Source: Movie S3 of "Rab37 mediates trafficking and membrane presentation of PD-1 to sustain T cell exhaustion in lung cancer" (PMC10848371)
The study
The authors ask how PD-1, an inhibitory receptor of T cells, travels inside cells and reaches the plasma membrane, and test whether Rab37, a small GTPase of vesicle transport, has a part in it. They use T cells, mice, patient samples and transfected cell lines.

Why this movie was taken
T cells grow in suspension and are hard to film live, so human 293T cells were used. They were transfected with GFP-tagged PD-1 (green) and RFP-tagged wild-type Rab37 (red) and filmed 16-18 h later by live confocal microscopy with a 100x lens; overlap of the two colours appears yellow. A separate movie shows the control, GFP-PD-1 with an RFP empty vector. Single merged panel. The caption gives one image every 10 s over 50 s; no clock is visible in the supplied frames, and the file has many more frames than that interval implies, so the time per frame is unsure. Scale bar 10 µm.

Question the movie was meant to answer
Where are the PD-1 and Rab37 signals relative to each other in living cells, and how, if at all, do they change position over time?

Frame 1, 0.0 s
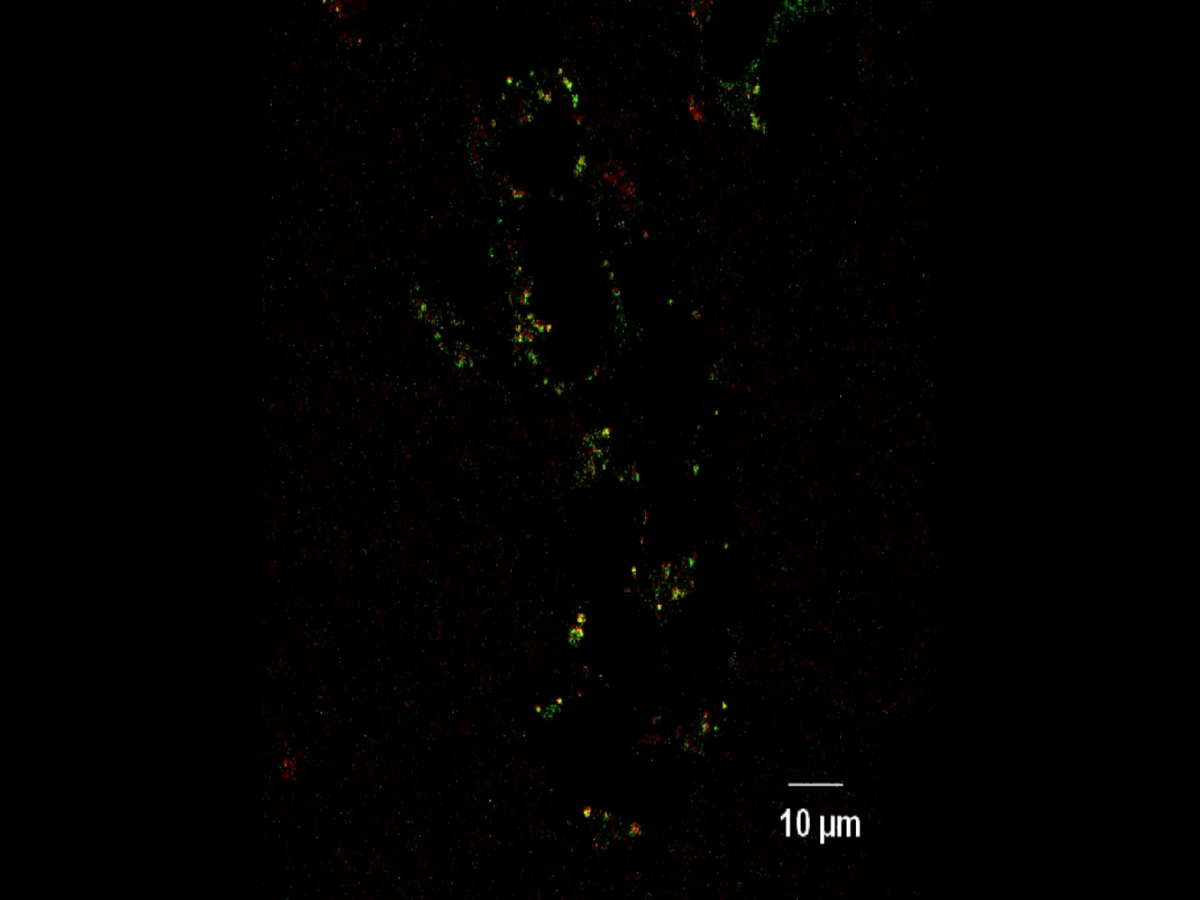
These human 293T cells, which normally have little or no PD-1, are making two tagged proteins: PD-1, a membrane-spanning receptor, and Rab37, a small GTPase. A receptor like PD-1 is made in the endoplasmic reticulum, passes through the Golgi and reaches the plasma membrane in vesicles; it can later be taken back into endosomes. Rab proteins in general attach to vesicle membranes in their GTP-bound form and recruit motors, tethers and other effectors that move vesicles and help them dock. The experiment asks whether PD-1 cargo and Rab37 share carriers, and whether they move together.

At the start, both proteins sit mostly in small puncta and clusters, as expected for vesicles or endosomes. Many puncta carry both signals, notably in the cluster beside the large unlabelled oval, while others hold mainly PD-1 and a few patches mainly Rab37, so sharing is partial. The cells exclude the faintly speckled medium, so the clump's outline can be made out: one row of puncta lies at its outer edge, while others line unlabelled areas inside it, from about 12 x 15 µm to about 15 x 32 µm for the oval. The oval is long for a single nucleus and may be most of a cell, but without a nuclear or membrane marker I can't settle that. Overlap at this resolution fits a shared compartment but doesn't prove binding, and one frame can't reveal the direction of transport.

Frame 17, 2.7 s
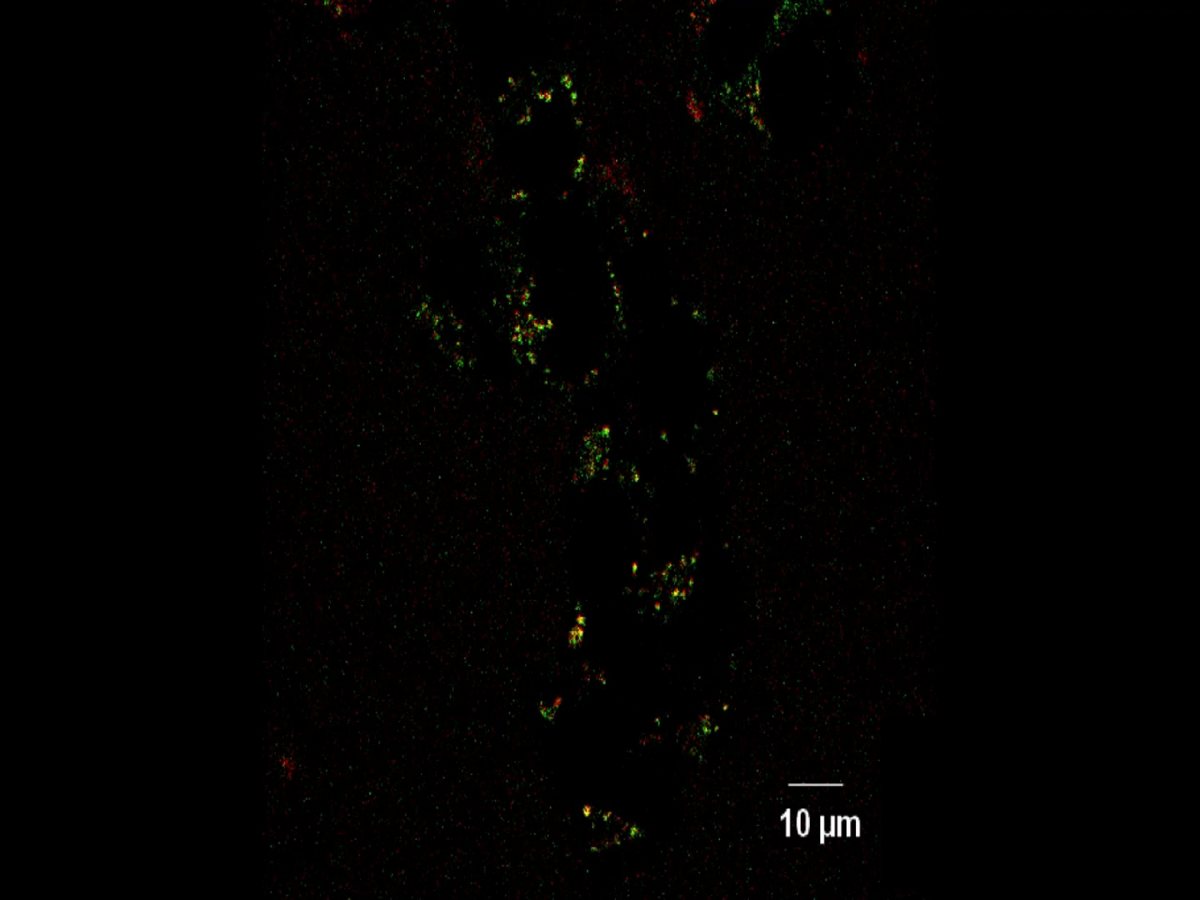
The PD-1/Rab37 compartments mostly hold their positions while small puncta within and around them rearrange. The mixed cluster beside the large oval and the compact mixed pair lower down keep both signals, so these proteins probably share fairly lasting compartments, such as endosomes or docked carriers, rather than overlapping by chance as vesicles pass. Mainly-Rab37 patches also persist, so sharing remains partial.

Along the oval's opposite side, the puncta form a clearer row, while those along its lower edge become sparser. In a small group near the bottom, PD-1 and Rab37 now look more side by side than superimposed. These shifts could reflect short vesicle movements, tethering or confined jiggling, but vesicles drifting through the thin focal plane, or moving between the recording of the two channels, would look similar. I see no coordinated flow toward a cell edge and no continuous PD-1 rim, so this interval doesn't show delivery to the plasma membrane. With the true timing uncertain, I can't give a speed.

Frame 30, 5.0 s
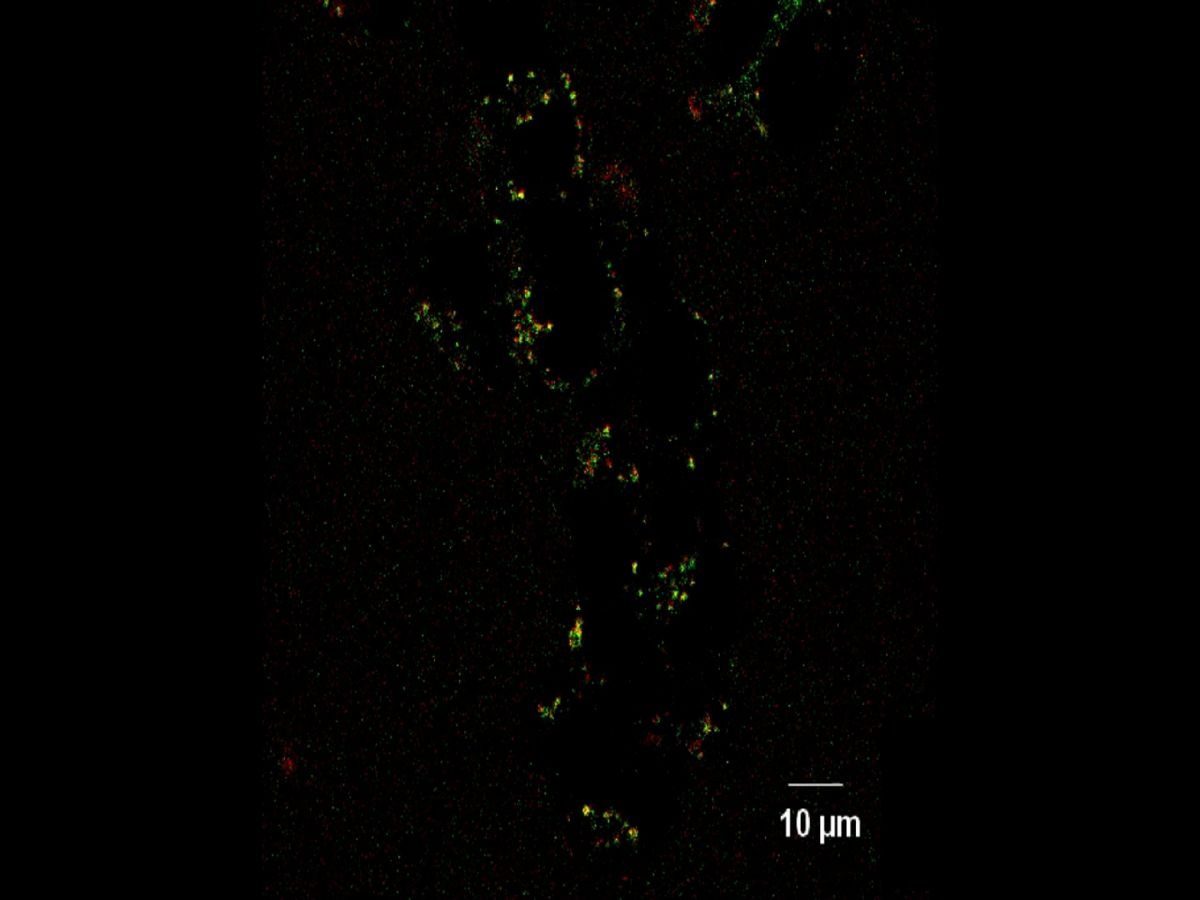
The PD-1/Rab37 compartments stay largely anchored while the carriers around them are rearranged locally. The mixed cluster beside the large oval persists, including its inward-pointing mixed punctum. On the oval's opposite side, the row gives way to one prominent mixed punctum with weaker neighbours, and puncta return along the lower edge. Next to the smaller unlabelled area above, the elongated PD-1-rich body shrinks as several mixed puncta appear along the same border. The compact pair lower down now looks like one elongated body.

This fits tethered endosomes or docked carriers making short moves, perhaps with some clustering or splitting, but focal drift could also explain it. Each image is held for about half a second of playback, yet more than half of the puncta can be followed from image to image, and these typically shift by only about 0.4 µm over the interval. That is short for steady motor-driven transport, though the uncertain clock keeps me from giving a speed.

The small group near the bottom is mixed again, so the earlier apparent separation and the thinning at the lower edge were probably transient. Mainly-Rab37 patches remain, and PD-1 still forms no continuous surface rim.

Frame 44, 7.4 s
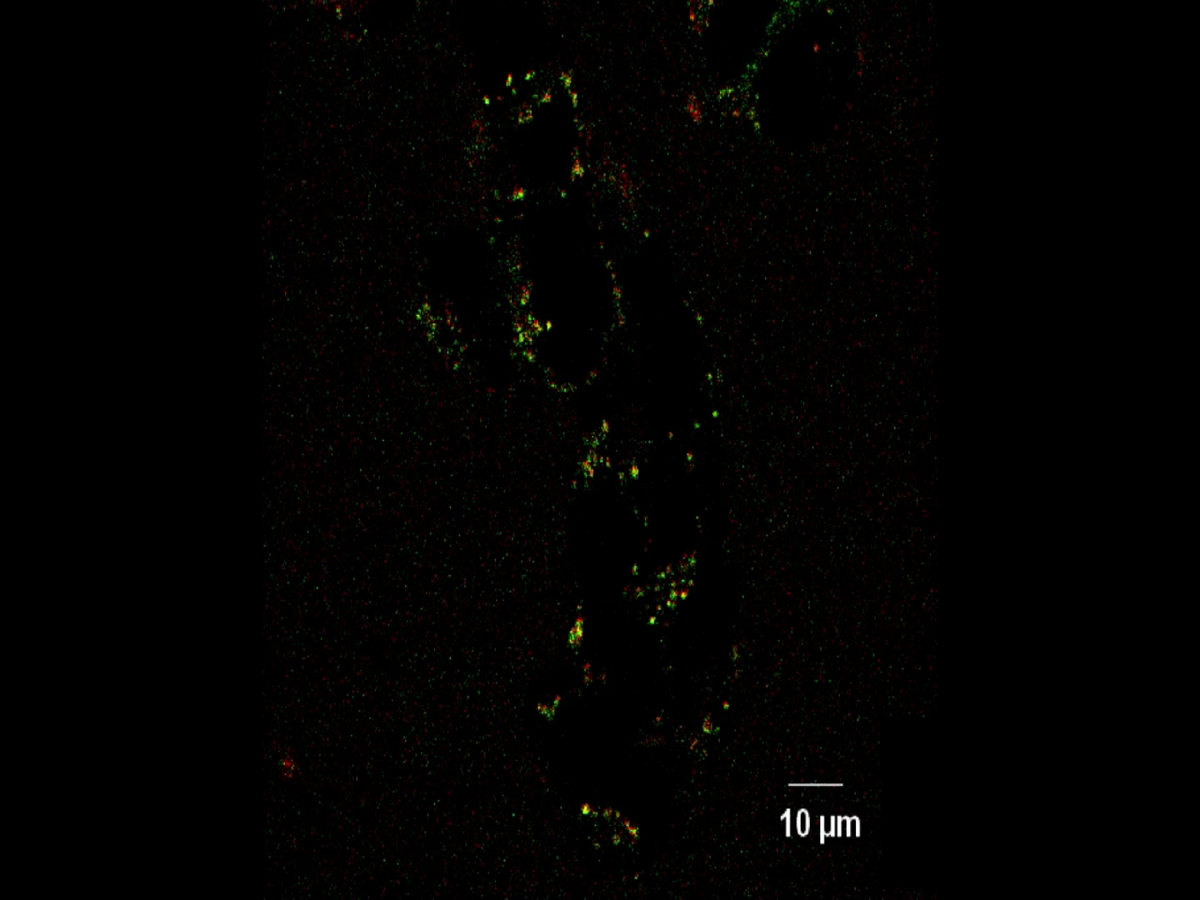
The carriers bearing PD-1 and Rab37 keep rearranging over short distances around compartments that stay put. On the side of the large oval opposite the mixed cluster, the lone prominent punctum is gradually replaced by a curved row of small puncta, several carrying both signals. A row stood there earlier too, so this border probably keeps a standing population of carriers that shuffle along it or pass in and out of the focal plane. The mixed cluster and its inward punctum persist, as does the elongated body lower down, which fits anchored endosomes or docked carriers; puncta that can be followed throughout shift by only about a quarter of a micrometre.

Sharing remains partial. The Rab37-rich patch beside the smaller unlabelled area dims only slightly and picks up a little PD-1, while a PD-1-rich band bordering the upper neighbouring cell holds little Rab37. That band runs between two unlabelled cell bodies, so it could be membrane at a cell contact, or a biosynthetic pool such as endoplasmic reticulum in a thin strip of cytoplasm. No carriers visibly feed it, so surface delivery remains unshown.

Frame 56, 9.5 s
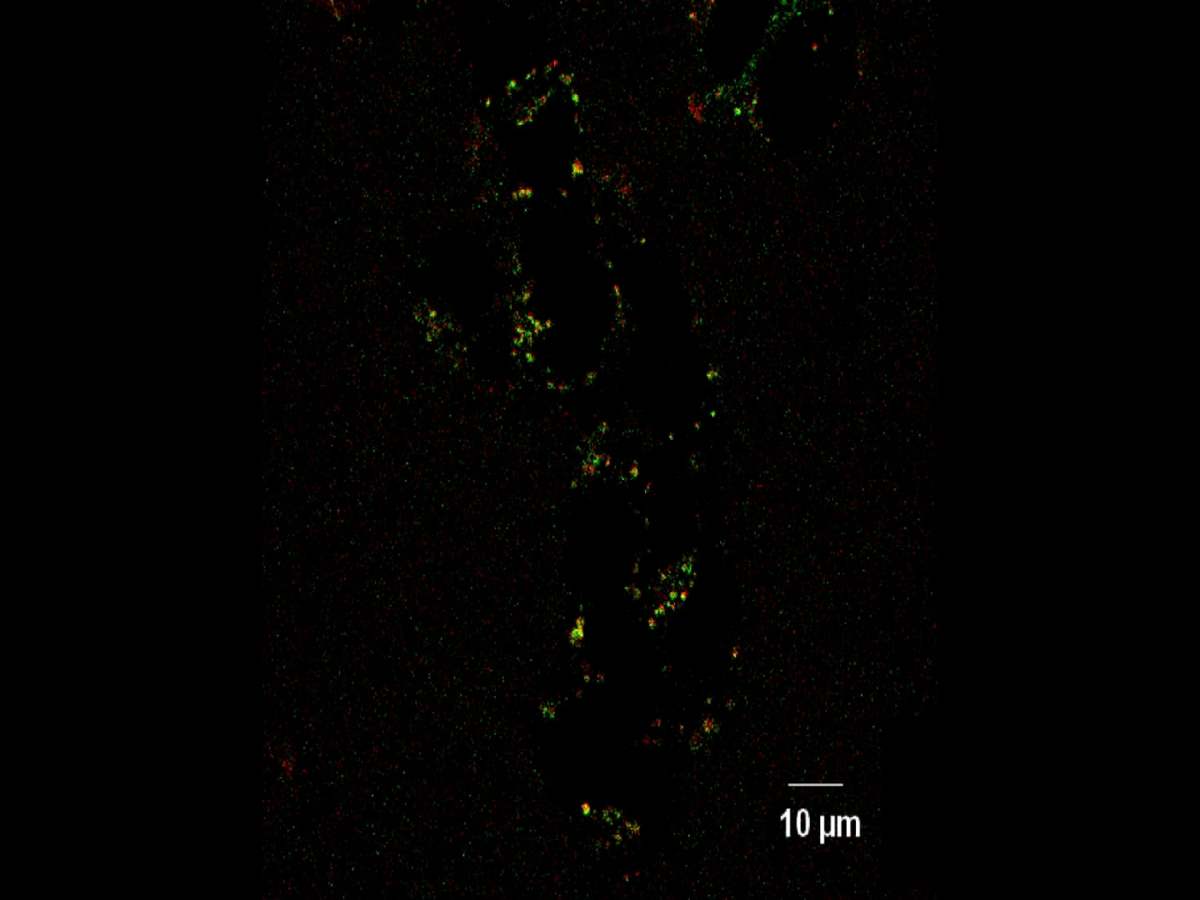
The compartments carrying PD-1 and Rab37 stay anchored while their local arrangement changes again. Between the smaller unlabelled area and the large oval, one mixed spot becomes a short row along the border, and both signals spread together. That would fit a shared compartment stretching or separating, or neighbouring carriers lining up. A second mixed spot nearby becomes more compact, and the large mixed cluster persists. On the oval's opposite side, signal concentrates into a short mixed streak within the row, while the lower-edge arc breaks into separate spots, which supports a shuffling population along this border.

On the clump's outer border, a mixed punctum does glide. PD-1 and Rab37 slide together along the edge toward the next bright punctum, by 1-2 µm since the movie began, and then dim. This is joint movement, but it runs along the edge and not outward, and slow movement of the edge itself could carry it. Other puncta fade in place as neighbours brighten; part of that gradualness comes from successive images sharing signal, so the briefest exchanges are blurred.

The two proteins still part company in places: a PD-1-rich punctum brightens near the neighbouring cell's PD-1 band, beside a persistent Rab37-rich patch. Whether it arrived there or came into focus is unclear, and no fusion with the surface is visible.

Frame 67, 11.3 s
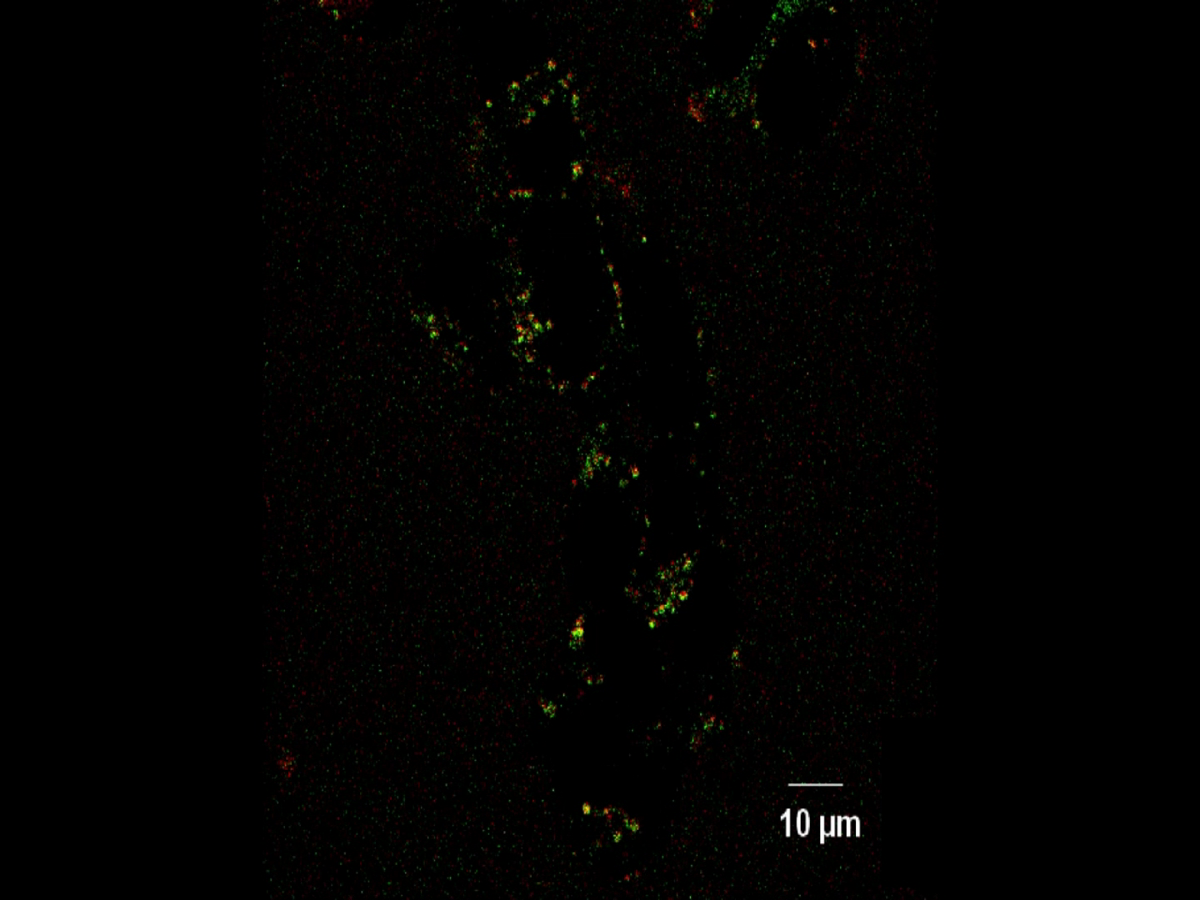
The PD-1 and Rab37 carriers on the large oval's side opposite the mixed cluster now form a thin, nearly straight file. The short mixed streak stays in its middle while small puncta, many PD-1-rich, appear above and below it. Most of the file is in place partway through the interval and then holds. Carriers could be strung along a microtubule or held at a narrow cell border, but without a marker for either I can't choose. The puncta appear along the line rather than visibly travelling down it, so it gives no direction of transport.

Elsewhere, the elongated PD-1-rich body inside the smaller unlabelled area gives way to separate mixed puncta, which fits a compartment dividing or a tilted structure leaving focus. The large mixed cluster remains anchored.

The PD-1-rich punctum near the neighbouring cell's band fades, while the band's own PD-1 signal rises by about a tenth. That timing would fit cargo joining the band, but no punctum is seen reaching it, and the band coming slightly more into focus would look the same. The Rab37-rich patch beside it persists.

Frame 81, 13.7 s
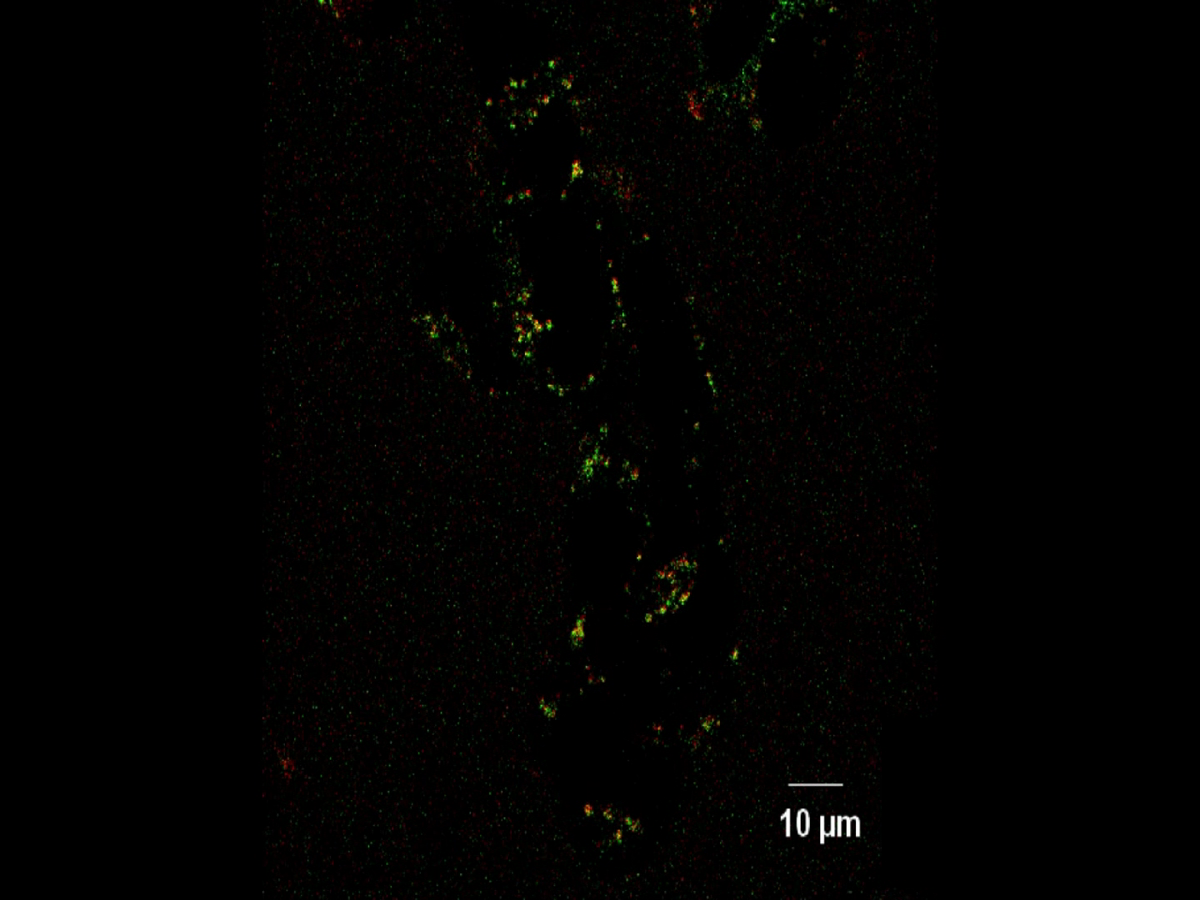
The compartments holding PD-1 and Rab37 stay anchored while carriers at several borders regroup. Between the smaller unlabelled area and the large oval, the short mixed row holds through the first half, then breaks into separate puncta. The mixed spot nearby persists throughout, so the row was probably neighbouring carriers or a compartment that came apart, not a lasting structure. The file along the oval loses its even spacing and gathers around its mixed streak, again pointing to a shuffling population.

Along the outer border beyond that file, a PD-1-rich punctum brightens and fades while a streak further along strengthens. Both are visible together for a time, so this isn't one vesicle simply travelling; separate carriers or focal drift would explain it.

Lower down, a large mixed cluster now surrounds a small unlabelled centre, perhaps endosomes packed around an unlabelled organelle. The neighbouring cell's PD-1 band narrows and remains Rab37-poor, with no visible carrier fusion.

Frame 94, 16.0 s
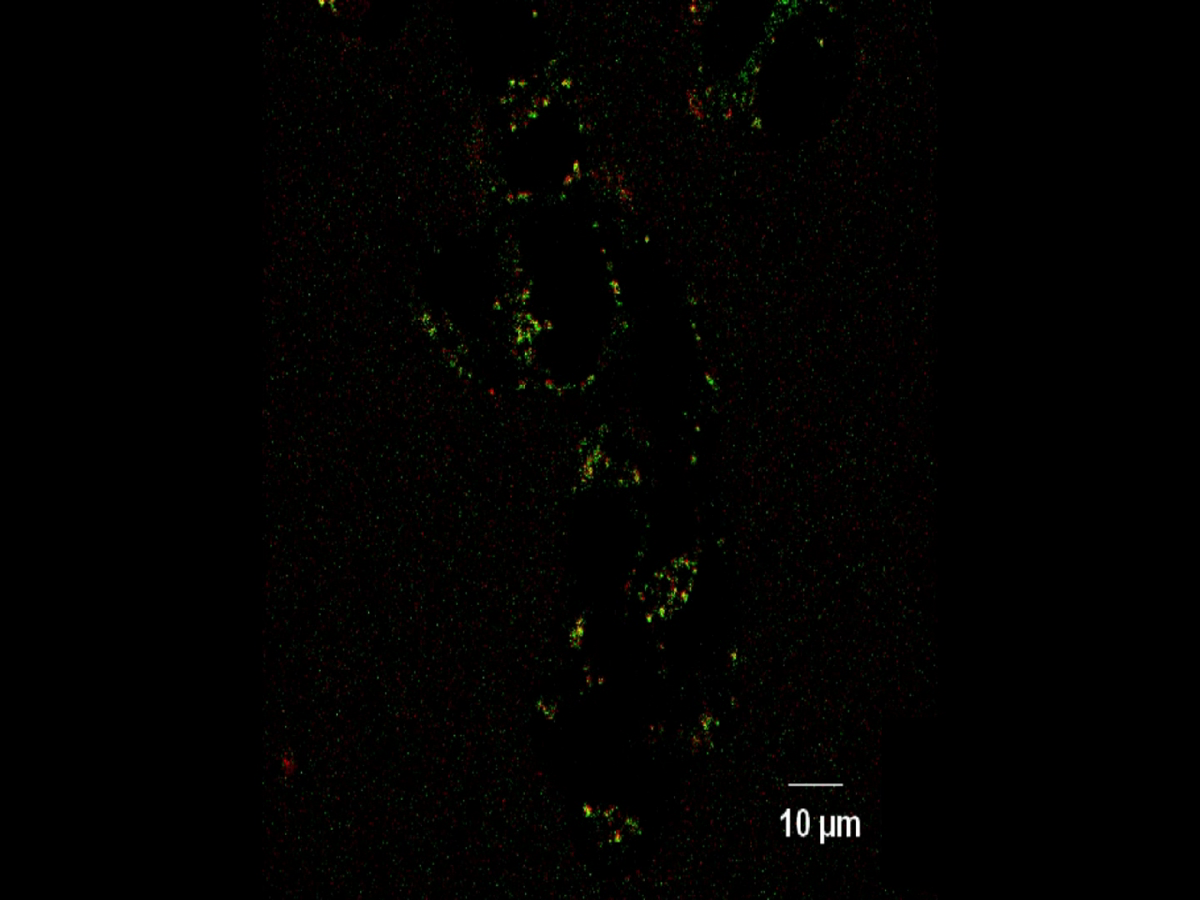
The PD-1 and Rab37 compartments remain anchored, but how the two proteins sit within them changes. Between the smaller unlabelled area and the large oval, the persistent mixed spot resolves about midway into a PD-1-rich part with a Rab37-rich neighbour, and stays that way. This could be PD-1 cargo and Rab37 separating into different domains or carriers, or two adjacent vesicles turning or coming into focus. Along the same border, the puncta that had broken apart line up again into a short row, now Rab37-rich, which favours neighbouring carriers regrouping at a fixed site over one compartment falling apart for good.

The mixed streak beside the oval broadens into a small body with a dim centre, perhaps a swollen endosome or a few clustered vesicles. Puncta fill in the lower-edge arc without a visible path from the mixed cluster. The neighbouring cell's PD-1 band shows no clear gain, so delivery to the surface remains unshown.

